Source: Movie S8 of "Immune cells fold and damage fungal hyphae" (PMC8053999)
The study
The authors film cultured macrophages together with fungal cells, mainly the yeast and filament forms of Candida albicans, to see how immune cells deal with fungal filaments (hyphae), which are hard to take up because of their length. They also test which macrophage receptors and cytoskeletal components matter.

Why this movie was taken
It extends the description beyond C. albicans. Mouse bone marrow-derived macrophages (BMDMs) are filmed with a hypha of Mycelia sterilia, a non-sporulating, non-pathogenic environmental mold that is evolutionarily distant from C. albicans. No drug treatment is mentioned, and whether the hypha is live or fixed is not stated. It is a single grayscale panel, apparently transmitted light, with no fluorescent marker described. The movie represents 60 min in 60 frames, so about 1 min per frame if evenly spaced. No clock or scale bar is visible in the first and last frames; live imaging in the study generally used a ×20 objective.

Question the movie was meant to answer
How do macrophages interact with a long hypha of a fungus unrelated to C. albicans, and what, if anything, happens to the hypha's position and shape over the hour?

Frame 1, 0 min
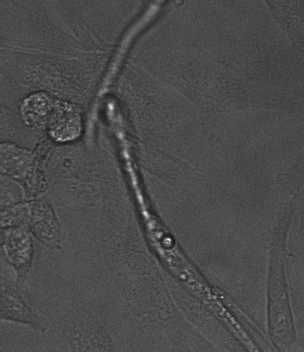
Two kinds of cell meet here: mouse bone marrow-derived macrophages and a mold filament too long to engulf easily. A hypha is a turgid tube stiffened by a chitin- and glucan-rich wall. Macrophages normally recognise such walls through surface receptors, including the β-glucan receptor Dectin-1 in other fungi, then drive actin-rich membrane around the target to enclose it in a phagosome. When a filament outreaches the cell, uptake can stall with part of it outside. The experiment asks whether macrophages can nevertheless shift or deform a hypha unrelated to *Candida*, using force from their actomyosin cytoskeleton.

At the start, contact already seems established. A bare, smooth length of hypha runs down to a junction beside two rounded, granular macrophages, its blur suggesting that it lies above or below the focal plane. From that junction a long, spindle-shaped body extends away at an angle, its granules and round vesicles suggesting macrophage cytoplasm stretched along the filament, probably with hypha inside. Whether the two arms are one bent hypha or two crossing filaments is unclear, because a short blurred stub continues past the junction. Other macrophages lie flat and spread nearby, apparently unengaged. A single frame cannot show whether anyone is pulling; the angle between the arms is the thing to follow.

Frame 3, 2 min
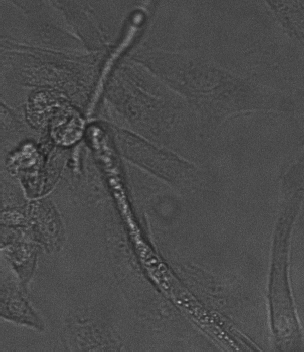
The hypha is being drawn toward the rounded macrophages almost as a single piece. The junction shifts slightly in the first minute and further in the second, closing the gap to the nearer round cell, while the spread macrophages far from it stay put, so this is not stage drift. The upper arm and the granule-filled arm travel together, and the angle between them barely changes: so far this is displacement more than folding. Actomyosin traction through adhesions to the wall would explain it, but the cell doing the pulling cannot be identified, and flotation of a loosely attached filament remains possible.

Between 1 and 2 min, a neighbouring flat macrophage gathers into a taller, ruffled mass, probably by cortical contraction.

I would soften the earlier reading of the granular arm. Its smooth, continuous outline and blunt end fit a hypha containing its own vacuoles and droplets at least as well as stretched macrophage cytoplasm. Sharper internal texture partly reflects a focus change.

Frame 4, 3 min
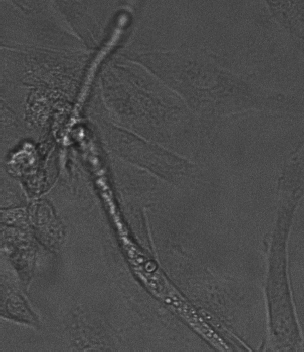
The hypha keeps travelling toward the macrophages, and the gap to the nearest one has now closed. That cell loses its smooth, rounded outline, and its granular cytoplasm lies lower and irregularly against the junction. This would fit a macrophage spreading over the wall and strengthening its grip, as in an early phagocytic cup, although the filament may simply be overlapping the cell.

Both arms move sideways by a similar amount, the granular arm's far end lagging slightly, and the angle between them is essentially unchanged. The stiff filament is therefore still being displaced rather than folded. The short stub beyond the junction appears to shift as well, so it probably belongs to the same fungal structure. The vesicles in the granular arm are carried along in nearly the same order, whichever cell owns them.

Spread macrophages beside the filament largely hold their positions. Traction by the engaged cells is now more plausible, but free drift of the hypha until contact could look the same; motion continuing after contact would favour pulling.

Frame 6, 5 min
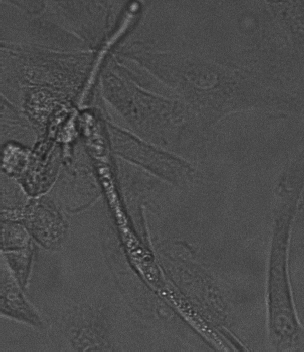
The hypha moves again, mostly between 4 and 5 min, and now largely along its own length, so earlier contact did not lock it in place. The sharply imaged upper part advances outward (a blurred continuation runs past it, so the true tip is not seen), while the granular arm's vesicles follow in the same direction by a smaller step, and the spread macrophages stay put. The angle between the arms is nearly unchanged. Macrophages holding the junction could be pushing or sliding the filament, but this is no longer simple travel toward them, so passive pivoting or loose attachment remains open.

A focus change sharpens the junction and alters my reading of it: the thin arm appears to pass through a macrophage's granular mass and emerge as the stub, while the granular arm ends bluntly beside it. That favours two crossing hyphae, or a branch, over one bent filament.

The nearby macrophages remain joined to the junction by a granular band of cytoplasm. A faint curved edge reaching toward the granular arm may be a thin lamella, or simply newly in focus.

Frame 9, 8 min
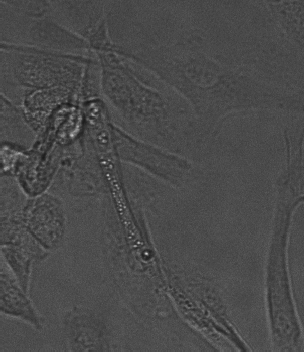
The junction macrophage changes shape as the thin arm is lost from view, so grip and load may be changing. Between 7 and 8 min, its granular mass goes from a peak pointing up that arm to a smooth, rounded lobe beside the granular arm's blunt end. A stretched cortex recoils this way when tension drops, but actin-driven membrane closing around a held segment could look similar.

The thin arm's bright outer end leaves the field by 6 min, then its shaft fades through 7 min and is nearly gone at 8. It could have tilted or slid away; the focus has probably also shifted toward the flat cells, so its loss does not show digestion or breakage.

The granular arm creeps a little farther along its axis, mostly by 6 min, then nearly stops, its large vacuole almost stationary. The thin arm's disappearance without it being dragged along strengthens the idea of two separate filaments. Sharply resolved droplets inside a straight-walled tube support fungal cytoplasm. I see no folding yet.

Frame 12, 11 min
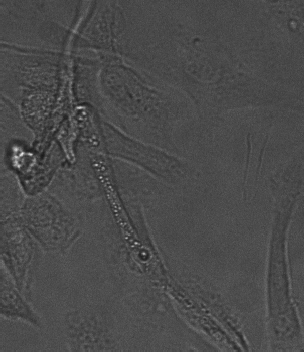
The junction macrophages are loaded again and now move both fungal arms. By 9 min the rounded lobe has become a pointed, parallel-sided process on one side and a granular cuff rising along the returned thin arm on the other, and both persist. This could be actin-driven membrane advancing over the wall around a filament that runs through the cell, with the process covering its stub; a pulling pseudopod is also possible. The 8 min rounding was therefore brief, not a lasting release, and the thin arm's loss was probably tilt or focus.

The granular arm's blunt end steps toward the macrophages from 8 to 11 min, while its distal vacuole barely moves, so it is pivoting and still straight. This graded shift suggests traction at the junction rather than free drift. An adjoining spread cell's edge shifts too, perhaps tethered.

The thin arm curves above the cuff, but whether this is new bending or native shape is unclear. Nearby, a refractile macrophage compacts, probably by cortical contraction.

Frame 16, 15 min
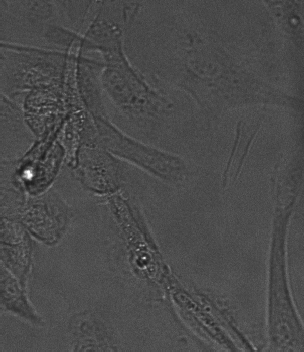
The granular arm's surface is changing in a way a rigid hyphal wall would not, so at least its outer layer is macrophage membrane. By 13 min its edge is kinked and drawn toward the thin arm like a tent. It straightens at 14 min, and by 15 min that edge has faded, leaving a broad granular lobe with a ruffled margin partway down. The large vacuole hardly moves, and the droplets underneath keep their single-file order while the surface ruffles. Membrane under tension may be letting go or being remodelled by actin around a more stable core, which could be an enclosed hypha or the cell's own droplets; the droplets turn from bright to dark as the focus passes through them, so focus adds to the fading.

At the junction, the pointed process fills out and gains a round vesicle, as if cytoplasm is flowing along a held filament. The refractile macrophage draws its bright knob inward and elongates toward this site along a straight, dark-edged stalk, probably through cortical contraction.

The thin arm sways slightly but keeps its gentle curve, so folding is not yet evident.

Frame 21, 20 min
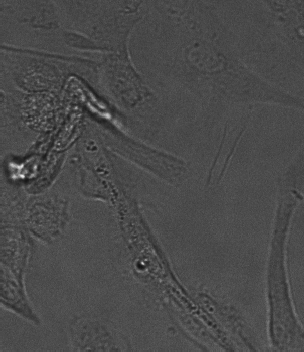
The macrophage at the junction is now folding the hypha, the first clear bending in this film. The thin arm only leans at 16 and 17 min and bows at 18. It then turns sharply by 19, and by 20 the outer part has swung back to an acute angle with the held part. Because the stem stays gripped while only the outer segment swings, this is not displacement or simple tilt, although its blurred far end makes the true angle uncertain. The hinge sits near the upper limit of the granular cuff, where an actin-rich grip could act as a fulcrum while actomyosin pulls the outer segment down. The outline looks continuous around the hinge, but a cracked wall cannot be excluded.

Just before the swing, between 16 and 17 min, the pointed process withdraws into a rounded lobe along the stem, perhaps as cytoplasm and cortex are redeployed. The refractile macrophage ruffles at its bright end. Spread neighbours barely move, so the force is probably local.

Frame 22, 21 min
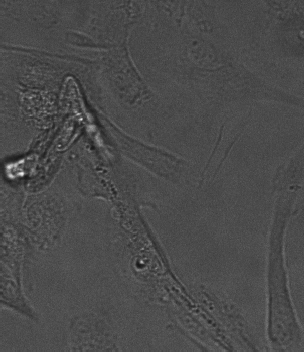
The macrophage keeps closing the fold, with the outer part of the hypha swinging roughly 20° further toward the held stem in one minute. The hinge hardly moves and its outline stays rounded and continuous, so the wall is bending tightly at one place, with no visible break. Granular macrophage cytoplasm now fills the crook between the two limbs and meets the outer limb at a few bright, refractile points. A cell attached to both limbs could shorten this bridge by actomyosin contraction and draw them together, though membrane wrapping around the bend or some tilt of the outer limb would contribute to the same view.

The long, broad strip that seemed to continue the outer limb at 20 min stays behind as the limb swings, so it is probably a spread neighbouring cell. The granular arm's droplets and large vacuole scarcely shift, even though the outer limb now approaches them, which supports locally applied force.

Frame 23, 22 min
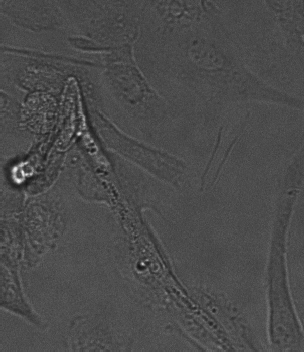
The macrophage narrows the fold again, but more slowly: the outer limb near the hinge swings about 10° closer to the held stem. The hinge hardly moves and remains smooth, as expected if the grip is fixed and cell-generated tension keeps drawing the limb inward. Granular cytoplasm still fills the crook, and its scattered refractile points are now mainly one spot at the base, perhaps a focal attachment or simply compressed membrane.

The spread neighbour stays behind as a gap opens beside the limb, confirming that it was not part of the hypha. The outer limb now lines up with the granular arm and sharpens into the same focal plane, so it has probably been lowered onto it, though a focus change contributes. Overlap and true continuity look alike here. The arm's droplets barely shift, so it is not being dragged along noticeably.

The refractile macrophage's knob rounds up and draws slightly inward, probably through cortical contraction.

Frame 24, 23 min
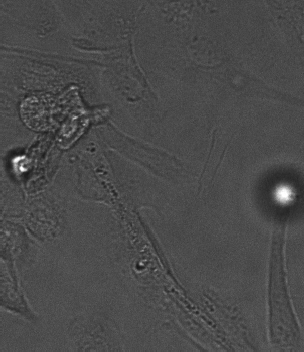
The macrophages abruptly gather into a compact mass around the fold, ending the slow closure of earlier minutes. In one minute the long triangle of two limbs gives way to a shorter cluster with a lowered, jagged apex, a closed lobe below it and a blunt granular process on the side facing the spread neighbour. Actomyosin contraction around the bent hypha, with membrane sealing over it, would produce this.

The outer limb is no longer traceable. It may have been drawn against the stem, tipped out of focus (the process could be its foreshortened remnant), been released or snapped. No broken end is visible, so the fold's fate is open.

The granular arm's droplets and vacuole stay put and remain visible where the limb lay a minute ago, so the alignment at 22 min was overlap rather than continuity: the folded limb and the granular arm are separate structures. The arm's topmost droplets still sit just below the cluster's lobe, so the two probably remain in contact there, although the arm's upper edge is not resolved. The refractile sphere that appears far away is out of focus and probably a floating cell, unrelated to the fold.

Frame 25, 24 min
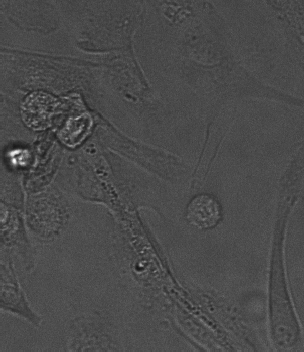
The macrophages holding the fold continue to round up, though less abruptly than a minute ago. The blunt granular process withdraws, the lobe below the apex widens into a smooth-edged oval, and the jagged apex sinks and flattens. Retraction and rounding together fit cortical actomyosin tension drawing loose membrane back into the cell body, perhaps around an internalised piece of hypha. The oval's bright, irregular inner contour could be folded filament, a phagosome or simply ruffled membrane. The process's loss weakens the idea that it was the foreshortened outer limb, but the limb is still untraceable, so engulfment, breakage and release remain open.

A dark edge now runs from the cluster along the spread neighbour, perhaps a tensed contact between the cells. The granular arm's droplets and vacuole stay put, so the compaction remains local.

A round granular cell appears near focus in the open area as the distant refractile sphere disappears. It is probably that floating cell settling, with no sign of involvement in the fold.

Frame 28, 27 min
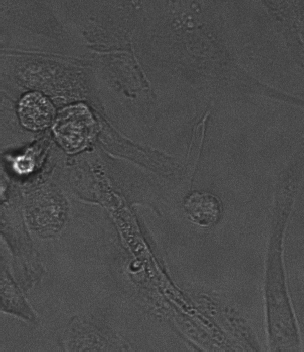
The macrophage that held the fold finishes gathering itself into one rounded body. The jagged apex is taken in by 25 min, and the oval lobe stops being a separate compartment as it merges into a broader cell, which is nearly polygonal by 27 min. The loss of the oval's bright inner contour makes a discrete phagosome there less likely; it was probably a ruffle or lobe. Cortical actomyosin tension would pull the loose folds into one body this way.

Coarse, curved texture now fills the cell. It could be folded hypha packed inside or just wrinkled membrane, and since no filament emerges, internalisation remains unproven against breakage or loss.

The round macrophage next to it now has its own clear outline and only a narrow contact, so the two are distinct cells, though sharper focus helps. The refractile macrophage draws its granular sheet into a tapered stalk, then shifts away between 26 and 27 min while staying tethered at that contact, as a contracting cell with one firm adhesion would. The granular arm's droplets and vacuole barely move, so tension stays local.

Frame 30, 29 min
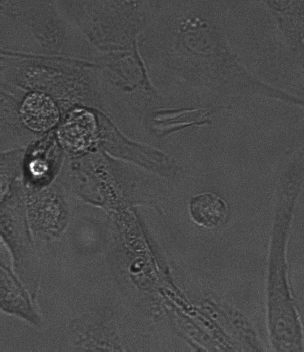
No hypha has visibly escaped from the rounded macrophage. In the open space well away from it, a thin pair of parallel lines swings through about 60–70° between 28 and 29 min and comes into clearer focus, but it cannot be the lost limb: it has been in the field since about 8–9 min, when the thin arm was still unfolded. It entered beside the elongated macrophage on the far side and has drifted slowly toward the cluster ever since. During the swing one end stays nearly fixed while the other sweeps, so it is probably tethered there. A fold or flap of a very flat macrophage would behave this way, though a loose strip of other material is possible. The fate of the folded limb is therefore no clearer than at 27 min.

The refractile macrophage retracts its free-side process by 28 min, then moves back toward the shared contact as its stalk shortens and broadens. Cortical contraction against one firm adhesion would explain this. The cluster macrophage briefly spreads toward its neighbour, then rounds again with a ruffled edge, probably remodelling cortical actin; its contents remain ambiguous. The granular arm's vacuole stays essentially put.

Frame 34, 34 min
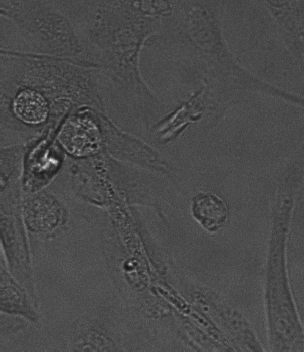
The refractile macrophage lengthens along a straight, dark rod that becomes clearer between it and the cluster macrophage. At 31 min this is little more than a thickened cell border. By 33–34 min it runs from inside the refractile cell past its neighbour, while the bright knob breaks into branched highlights. The rod lies in the place and slope of the straight, dark-edged stalk that tied this cell to the junction from about 5 min until it was obscured around 24–29 min, so it probably predates the fold. A tensed stalk or membrane fold explains it more simply than a piece of the lost limb, though a second filament held by this cell is possible. The round macrophage meanwhile draws away and the narrow contact between them opens, probably as adhesion there is lost.

The two-limbed object swings through upright and partly back about its fixed end, while its limbs shorten and crinkle. Such changes suit a flexible, tethered membrane fold better than a stiff hypha. The isolated round cell stays smooth until about 32 min, then grows small bulges, probably beginning to ruffle. The granular arm's upper droplets stay in place, but its large vacuole starts to creep sideways.

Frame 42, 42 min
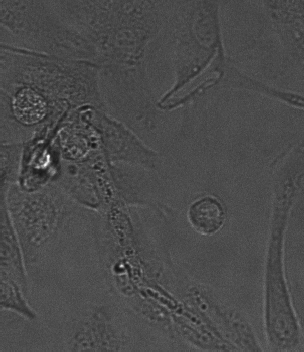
The object in the open space now looks like a macrophage's own membrane. It blurs at 37–38 min, then lengthens and smooths into a broad, blunt strap whose base meets the tensed edge of a spread macrophage by 41–42 min. A folded lamella being reshaped by actin explains this better than a rigid tube.

The cluster macrophage keeps its place but loses its crisp outline after 39 min, probably flattening, with some focus change. A small hooked loop sharpens at its apex; this could be tightly bent filament or a membrane fold. The refractile macrophage holds the straight rod in nearly the same position while its highlights rearrange, which favours a stiff or anchored structure but does not prove hypha.

The granular arm is bending at its knee: the upper droplets stay while the large vacuole creeps sideways and the lower part swings, so the angle off straight grows from roughly 30–35° to 40–45° in eight minutes. Whether an enclosed hypha is bending or only a compliant cell process is not resolved. The isolated cell smooths again, so its bulging was transient.

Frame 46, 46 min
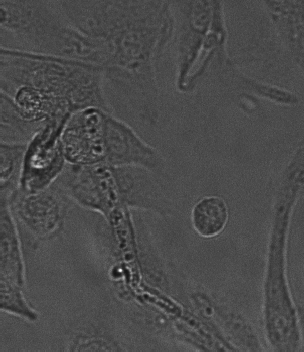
The macrophages at the contact site are settling rather than pulling harder. The refractile cell's bright, branched highlights shrink and its outline tapers to a smoother spindle, as expected if ruffles are resorbed and the cell lowers around the rod, which keeps its place. Focus moving toward the flat cells adds to this effect. The round macrophage beside it loses its even outline from 44 min, perhaps starting to spread.

In the cluster macrophage, the hooked loop rounds into a small ring above dark droplets, so it now looks more like a vesicle than tightly folded filament. The granular arm barely moves, but its droplets line up between clearer, nearly parallel edges, with a persistent knee beside the bright droplet. That strengthens the possibility of a bent hypha inside, although a narrow cell process would also have parallel edges.

Farther away, the membrane strap shortens and swings upright about its base, probably as the spread macrophage retracts it.

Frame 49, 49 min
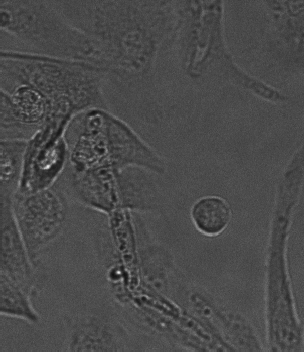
The cluster macrophage is spreading out rather than visibly resuming the pull. Its compact granular body loses its smooth border from 47 min and narrows away from the refractile cell, while the thin sheet on its other side steadily extends its tip outward. This would fit cortical tension easing as actin-driven lamella advances over the substrate, although the sheet could belong to an underlying neighbour and focus contributes to the fading.

Below it, a membrane edge that curved smoothly into the granular arm becomes taut by 48–49 min. It now meets the arm at a sharp corner opposite a fainter edge, suggesting a thin sheet straddling the arm and anchored there. The arm's droplets keep their order. Its knee changes by no more than a few degrees, so this tension causes no abrupt bend, but three minutes is too short to tell holding from slow bending.

The refractile cell keeps the rod in place while its lower end broadens and its highlights gather again, so its settling was incomplete. The distant strap shortens further and fades, consistent with continued retraction.

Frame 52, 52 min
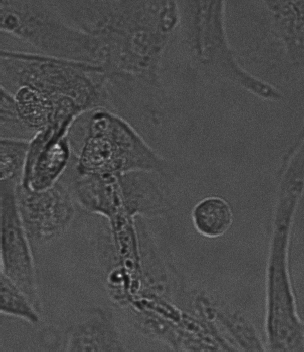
The macrophage at the old fold site now looks like one cell with the granular arm: a compact granular body, a thin fan of lamella and a long process. The taut corner where the sheet met the arm relaxes into a smooth curve by 52 min, and the opposite edge flares out to match, so both arm edges run into the fan. The droplet file also continues through the fan to the body, which regains a clear lower border from 50 min. This weakens my 49 min idea of a sheet straddling the arm, although overlap remains possible.

The file is narrower than the arm, so it could be vacuoles in an enclosed hypha or vesicles lined up along microtubules. The knee is now about 50–55° off straight, clearly sharper than the 40–45° of 42 min although no single minute shows it move. The arm is therefore still bending slowly while the cell above it flattens.

The refractile cell keeps the rod while its highlights gather toward the rod and its lower end rounds, probably cortical remodelling. Its round neighbour becomes irregular, consistent with spreading.

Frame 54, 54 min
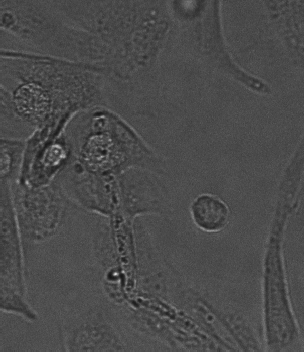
The macrophage at the old fold site keeps flattening, with no sudden pull. On the side facing the refractile cell, its lamella loses its rounded margin from 53 min and slants outward toward that neighbour. A dark droplet that sat against the granular body stands apart from it, as if the cytoplasm between were thinning, probably through actin-driven spreading at low cortical tension. The granular body now resembles the round granular centre of the flat cell next door, so it may be mainly the nucleus and surrounding cytoplasm rather than packed hypha.

The droplet file keeps its order and the knee changes too little in two minutes to tell bending from holding; whether hypha lies inside remains unresolved.

The refractile cell gathers its highlights into a small ring beside the rod by 53 min, while its smooth lower border fades and becomes angular by 54. It is probably lowering again around a persistent thick centre, and a bright, pointed corner may mark adhesion. Farther away, a spread macrophage's pointed process shortens and blunts, consistent with tip retraction.

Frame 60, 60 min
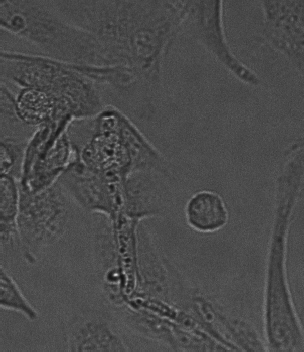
The macrophages end the hour flattening and exchanging contacts, with no second fold of the thin hypha to be seen. The refractile cell keeps its bright ring until about 57 min. The ring then widens and dims as the cell broadens around the unmoved rod and, by 60 min, pushes a pointed protrusion toward the fold-site macrophage. Actin-driven spreading would explain this. The fold-site cell's granular body bulges back from 57 min while its apex draws away from the rod, and the membrane edge between them straightens, suggesting tension between the two cells.

The apical ring, dark spots within the granular body and droplet file now form nearly one line, continuing past the knee. This modestly favours an enclosed hypha over scattered vesicles, though its wall is not resolved. The knee reaches about 60° off straight, a few degrees more than at 54 min, as the fold-site cell carries the arm's upper end sideways; slow bending of the arm therefore continues. The outer limb lost at 23 min remains unaccounted for.

Beside them, a long spread border separates from 58 min into a rounded upper margin and a pointed lower cell, probably through retraction or two overlapping cells parting.

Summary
Macrophages grip a hypha too long to engulf in one piece and load it mechanically, probably through wall receptors, actin-rich membrane and actomyosin. From 0 to 5 min two arms shift while nearby spread cells stay put. By 9–11 min a granular cuff rises along the thin arm. That arm bows at 18 min and hinges at the cuff by 19 min; the angle between its limbs then falls to about 60° at 20 min, 40° at 21 and 30° at 22. The macrophages compact around it at 23 min, and its outer limb is lost from view. They round up until 27 min and flatten late in the hour.

A second, slower change is easy to miss minute by minute. The knee in the granular arm stays about 20–30° off straight for the first half hour, then sharpens to 40–45° at 42 min and about 60° at 60 min. From 42 to 60 min the fold-site macrophage's apex moves sideways by about half the width of the rounded cell, with the arm's upper end following, so this cell is probably levering the arm. Whether the arm holds a hypha or is only a stretched cell process is unresolved.

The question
Largely answered. Macrophages hold this unrelated mold's hypha, displace it and fold it: the thin arm's sharp turn at 19–22 min, with its stem held, is the clear event. Folding is therefore not unique to *C. albicans*. Rat macrophages also extend a pseudopod along an over-long silver nanowire and bend it within minutes (PMC12998087), which suggests a mechanical response to length and stiffness more than to species. The granular arm's knee is weaker evidence, because no wall is resolved there.

Three things stay open: whether the granular arm contains hypha, whether the wall of the thin arm bent or broke, and whether uptake was completed. In the study's film of a fixed *C. albicans* filament, a limb likewise swings flat in about 2 min and is drawn in within several more, so uptake is a reasonable reading here. In another of its films, however, a folded filament stays visible as a dark, angular outline, and none is resolved in this rounded cell. One film without markers or inhibitors cannot establish the mechanism or how often this happens.

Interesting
1. The granular arm's knee sharpens at one place, and by 60 min the droplet file is interrupted there, with the upper part ending roundly. If a hypha is inside, a septum could act as a hinge, or the wall could have cracked. Bending of the arm: confident; hypha inside: low to moderate; cause: low. Calcofluor white for wall and septa, plus propidium iodide for damage, would distinguish these.

2. Bending has two tempos: minutes for the thin arm, and about 1° per minute over nearly half an hour for the granular one. The fast fold comes with a tight cuff and rapid compaction; the slow one accompanies spreading and sideways movement of the cell above. Around *C. albicans*, an actin cuff can last 90 min without contracting (PMC5897098), so a cuff may serve as an anchor while other parts of the cell pull. Confidence: high for the two tempos, low for the cause. LifeAct and myosin reporters, with blebbistatin added after 25 min, would test it.

3. The straight rod in the refractile macrophage, clear from about 33 to 60 min, is probably not the lost limb. A dark line of the same slope already runs along this cell's stalk from about 5 min, before the fold. The drifting two-limbed object is likewise not released hypha, since it was present by 8–9 min. The rod may be a tensed stalk tying the cell to the junction, or a second filament. Confidence: moderate that it predates the fold, low for its identity. A prelabelled hyphal wall with a macrophage membrane dye, imaged in z-stacks, would decide.

